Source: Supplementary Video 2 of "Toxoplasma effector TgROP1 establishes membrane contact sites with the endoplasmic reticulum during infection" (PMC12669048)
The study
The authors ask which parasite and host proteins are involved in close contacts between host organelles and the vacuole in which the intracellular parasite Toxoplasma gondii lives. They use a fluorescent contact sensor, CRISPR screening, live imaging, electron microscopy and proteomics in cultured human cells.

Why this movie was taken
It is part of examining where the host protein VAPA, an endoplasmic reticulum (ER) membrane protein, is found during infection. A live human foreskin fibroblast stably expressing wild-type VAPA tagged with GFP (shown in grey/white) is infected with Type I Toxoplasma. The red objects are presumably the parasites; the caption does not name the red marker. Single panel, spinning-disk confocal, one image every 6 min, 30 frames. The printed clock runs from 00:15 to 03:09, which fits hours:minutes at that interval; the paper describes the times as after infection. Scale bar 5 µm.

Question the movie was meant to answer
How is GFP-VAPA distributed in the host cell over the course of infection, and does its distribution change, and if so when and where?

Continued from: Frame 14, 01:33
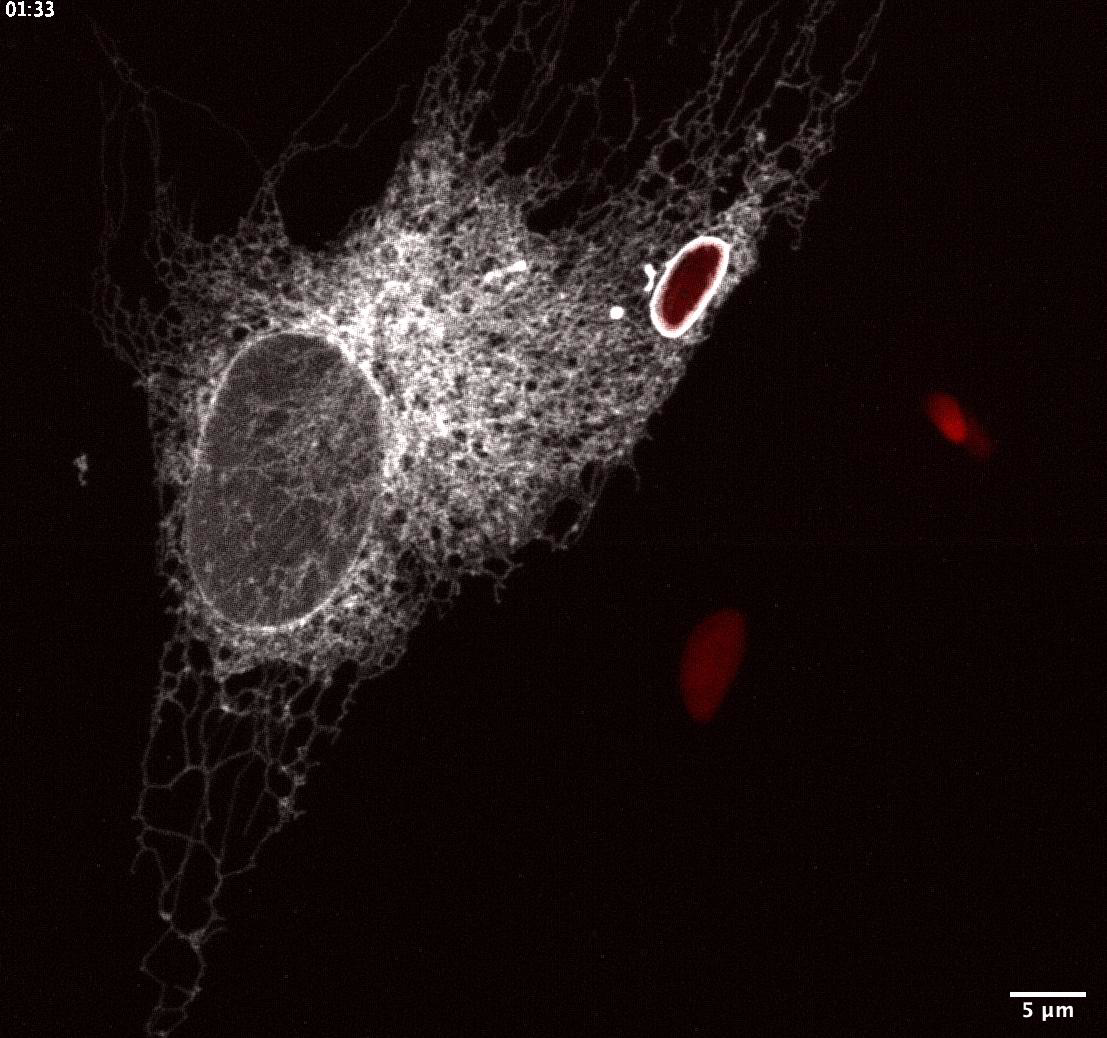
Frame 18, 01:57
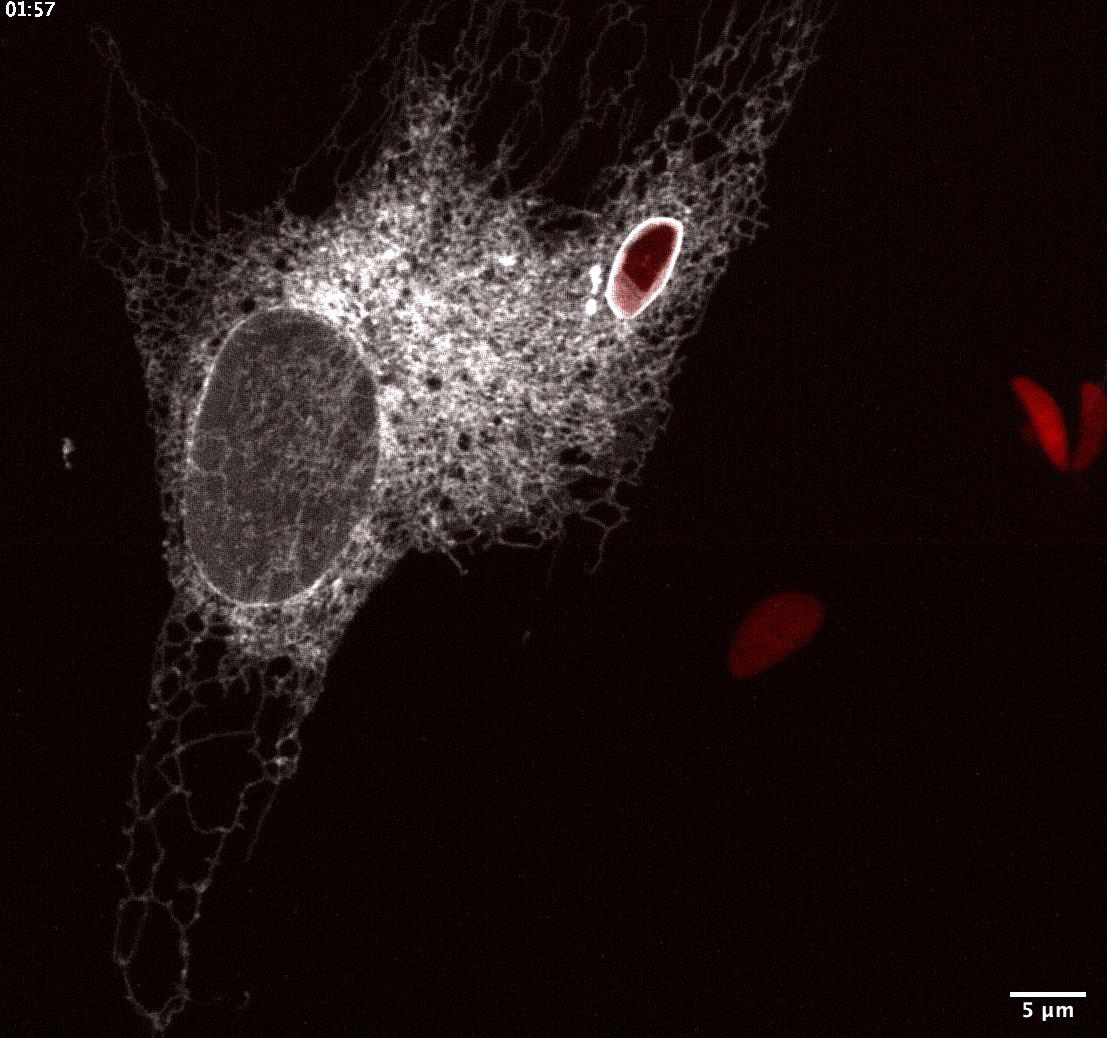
The vacuole holds its VAPA coat, now for at least 90 min, while moving about 3 µm closer to the nucleus. The coat stays closed as the ER margin, which had lain against the vacuole's outer side, gives way to a few micrometres of tubular network there, so the vacuole re-enters the ER mesh more than the margin advances.

The hooked projection meets the coat again by 105 min, then shows a narrow gap at 117 min. This corrects my suggestion of detachment: it probably stays linked outside the focal plane. The vacuole also closes on the older round VAPA body, which now lines up with the projection, perhaps as one beaded ER structure. The distant rod shrinks to a faint spot, so ER bodies can disperse while the coat persists.

VAPA overlap shifts from the outer flank to the nuclear-facing pole, ending with a sharp edge. That edge revives the possibility of an ER patch over one face, though tilt remains plausible.

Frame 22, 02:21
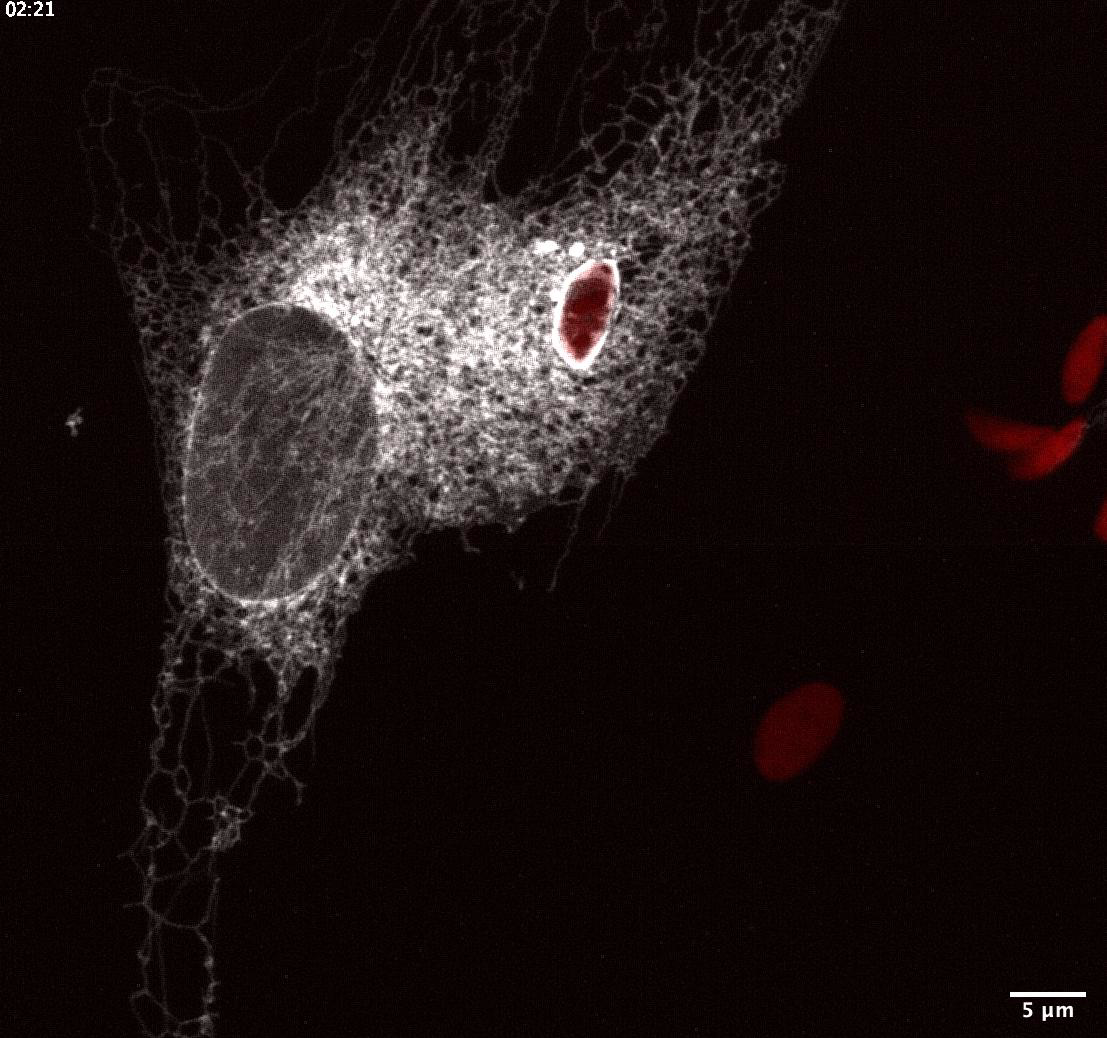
The vacuole travels inward through the ER, and its VAPA coat, complete until now, becomes uneven. It ends nearly 5 µm closer to the nucleus, covering more than half that distance in one step by 123 min and then creeping. The nucleus barely moves and the outer cell margin does not follow, while ER mesh fills in behind. This supports movement within the host cell rather than whole-cell shift, perhaps by minus-end-directed transport along host microtubules.

From that same step the rim on the trailing, outer flank is thin and locally weak, while the nuclear-facing flank and inner pole stay bright. Contact may be loosening on the trailing side, though a slight turn of the vacuole could also weaken one side of the rim.

The VAPA bodies meet the nuclear-facing flank by 123 min. One stays nearly in place as the vacuole slides past, ending beyond its outer pole beside another body that brightened in the ER; the lower one flattens against the coat, leaving a small bump. Such bodies therefore probably belong mainly to surrounding ER and contact the coat intermittently, weakening my idea of one permanently linked projection.

The sharp-edged VAPA overlap is gone by 123 min, and another patch with sharp borders appears at the opposite pole by 129 min. Small ER sheets passing over the face, none of them lasting, would explain this better than tilt alone.

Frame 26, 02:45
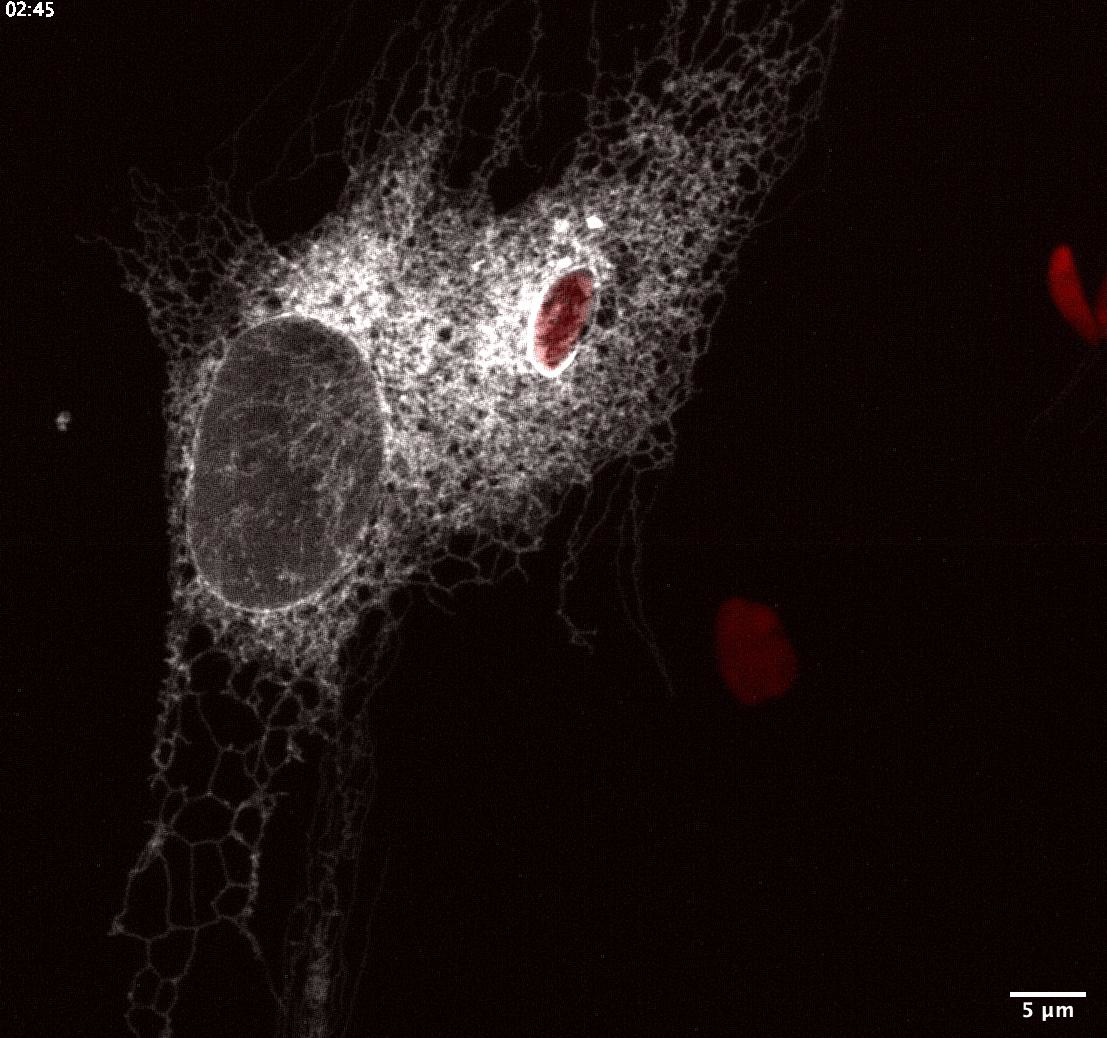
The vacuole's VAPA coat persists in part, 138 min after it appeared, and grows more one-sided. Between 2 h 27 min and 2 h 33 min the weak stretch on the outer flank extends to the outer pole, while the nuclear-facing flank and inner pole stay thick and bright. VAPA may be redistributing, or contact may be loosening on one side. VAPA signal also veils more of the parasite, as an oblique cut would produce, but the parasite's outline does not shrink and the ER stays sharp. That makes a change of plane less likely, without excluding a tilt.

The vacuole creeps less than 2 µm closer to the nucleus. The two VAPA bodies move the other way, ending beyond the outer pole with a gap, and one dims. This supports their belonging to surrounding ER, although a smaller VAPA patch near that pole might still link the two.

Below the cell body, ER tubules extend and join into loops, so the host keeps remodelling its periphery. A fainter VAPA-positive network also advances from the field edge and reaches the cell, probably a neighbour's process.

The uncoated parasite that has stayed nearby since 45 min broadens further and becomes irregular in outline by 2 h 45 min, unlike a single slender tachyzoite.

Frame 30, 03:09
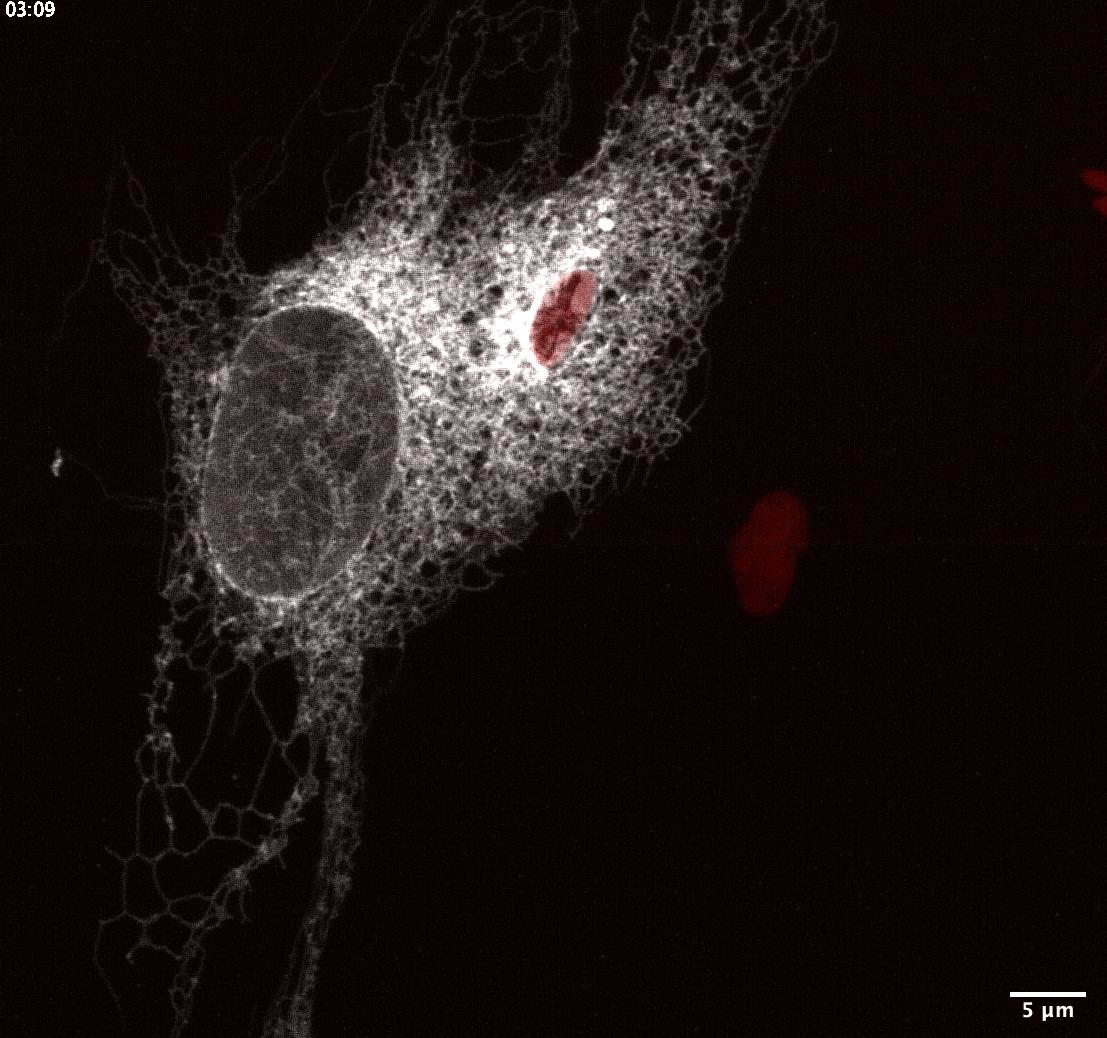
The vacuole keeps VAPA concentrated along its nuclear-facing side, but a complete coat is no longer resolved. The outer flank is broken at 2 h 51 min, hardly stands out from surrounding ER by 2 h 57 min, and by 3 h 9 min the rest blends into dense ER near the nucleus. The parasite's outline is as large as before and the ER is still sharp, which strengthens the case for VAPA release or ER rearrangement. Other work reports that host ER associates early with this vacuole and then declines (PMC10732070). However, sharp-edged VAPA patches cover parts of the parasite with dark seams between them, so a surviving rim outside this plane cannot be excluded.

Inward transport has stalled: the vacuole stays nearly in place while the nucleus moves about 1 µm toward it. The coated parasite shows no clear division. The uncoated one beyond the cell becomes two-lobed, with notches on opposite sides, perhaps two daughters sliding past each other. That would be early for a cell cycle of about 7 h (PMC12345243), unless it entered its host already well into the cycle.

Long tubules below the cell retract. The faint network that came in from the field edge becomes a dense tract meeting the cell body; a neighbour's process overlapped by this cell's ER fits best, though the two cannot be separated here. Overall, VAPA recruitment was rapid and long-lasting, with later asymmetry unresolved.

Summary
Toxoplasma lives in a vacuole made from host plasma membrane, and host ER lies against it. VAPA, an ER-anchored protein, is known to tether ER to other organelles by binding FFAT-motif partners. At 15 min, GFP-VAPA showed an ordinary ER pattern, and a parasite overlapping the network had no coat. Between 21 and 27 min, VAPA formed a bright, continuous rim around a newly arrived parasite. Diffusion of existing VAPA through the ER and trapping at the vacuole is the likely route, because six minutes leaves little time for synthesis. The rim stayed closed to at least 1 h 57 min while the cell remodelled and the vacuole shifted about 3 µm outward by 1 h 15 min, then moved toward the nucleus. From 2 h 3 min the rim weakened along the outer flank, and by 3 h 9 min it was no longer distinct from the dense surrounding ER except on the nuclear-facing side. Small VAPA bodies in the ER sometimes touched the coat, and the coated parasite did not clearly divide.

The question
GFP-VAPA changed from a general ER distribution to strong concentration around one vacuole between 21 and 27 min, without emptying the rest of the ER. The 51 min and 1 h 15 min frames show the complete rim. Every label dims in one step between 1 h 27 min and 1 h 33 min, an acquisition or display change, so the thinner rim just after it is not evidence of loss. The later change is different: the outer flank is thin by 2 h 21 min and unresolved at 3 h 9 min, while overall ER brightness and sharpness hold and the parasite's outline does not shrink. I lean toward real loss or redistribution, in line with reports that host ER association declines as infection proceeds (PMC10732070). The movie answers early recruitment clearly for this vacuole, but later change only partly. It has one plane, a saturated rim and no general ER marker, and it cannot identify the binding partner.

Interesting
1. The vacuole comes about 10 µm closer to the nucleus between 1 h 33 min and 3 h 9 min, partly in single 6-minute steps of about 2.5 µm, while the nucleus moves much less. The ER around it becomes about three times brighter, although the whole ER does not. Microtubule transport could carry it, and the ER's organising centre may shift toward it; host microtubules and their organising centre are known to gather at this vacuole (PMC10732070). I am confident of the movement, but not of its cause. Labelled microtubules and centrosomes, nocodazole and dynein inhibition would test this.

2. Compact VAPA bodies without parasites appear, touch the coat and separate from it. They may be stacked ER, possibly promoted by the tagged protein, or shed coat. Their presence is certain, their origin is not. Uninfected controls, endogenous tagging and correlative electron microscopy would distinguish these.

3. One uncoated parasite beside the cell can be followed from 45 min to the end. It grows from about 18 to 27 µm² in outline and becomes two-lobed by 2 h 57 min. Growth and early division in a cell without visible GFP-VAPA would fit, but so would swelling or two overlapping parasites. Outside-versus-inside staining, a vacuole marker and z-stacks would tell.

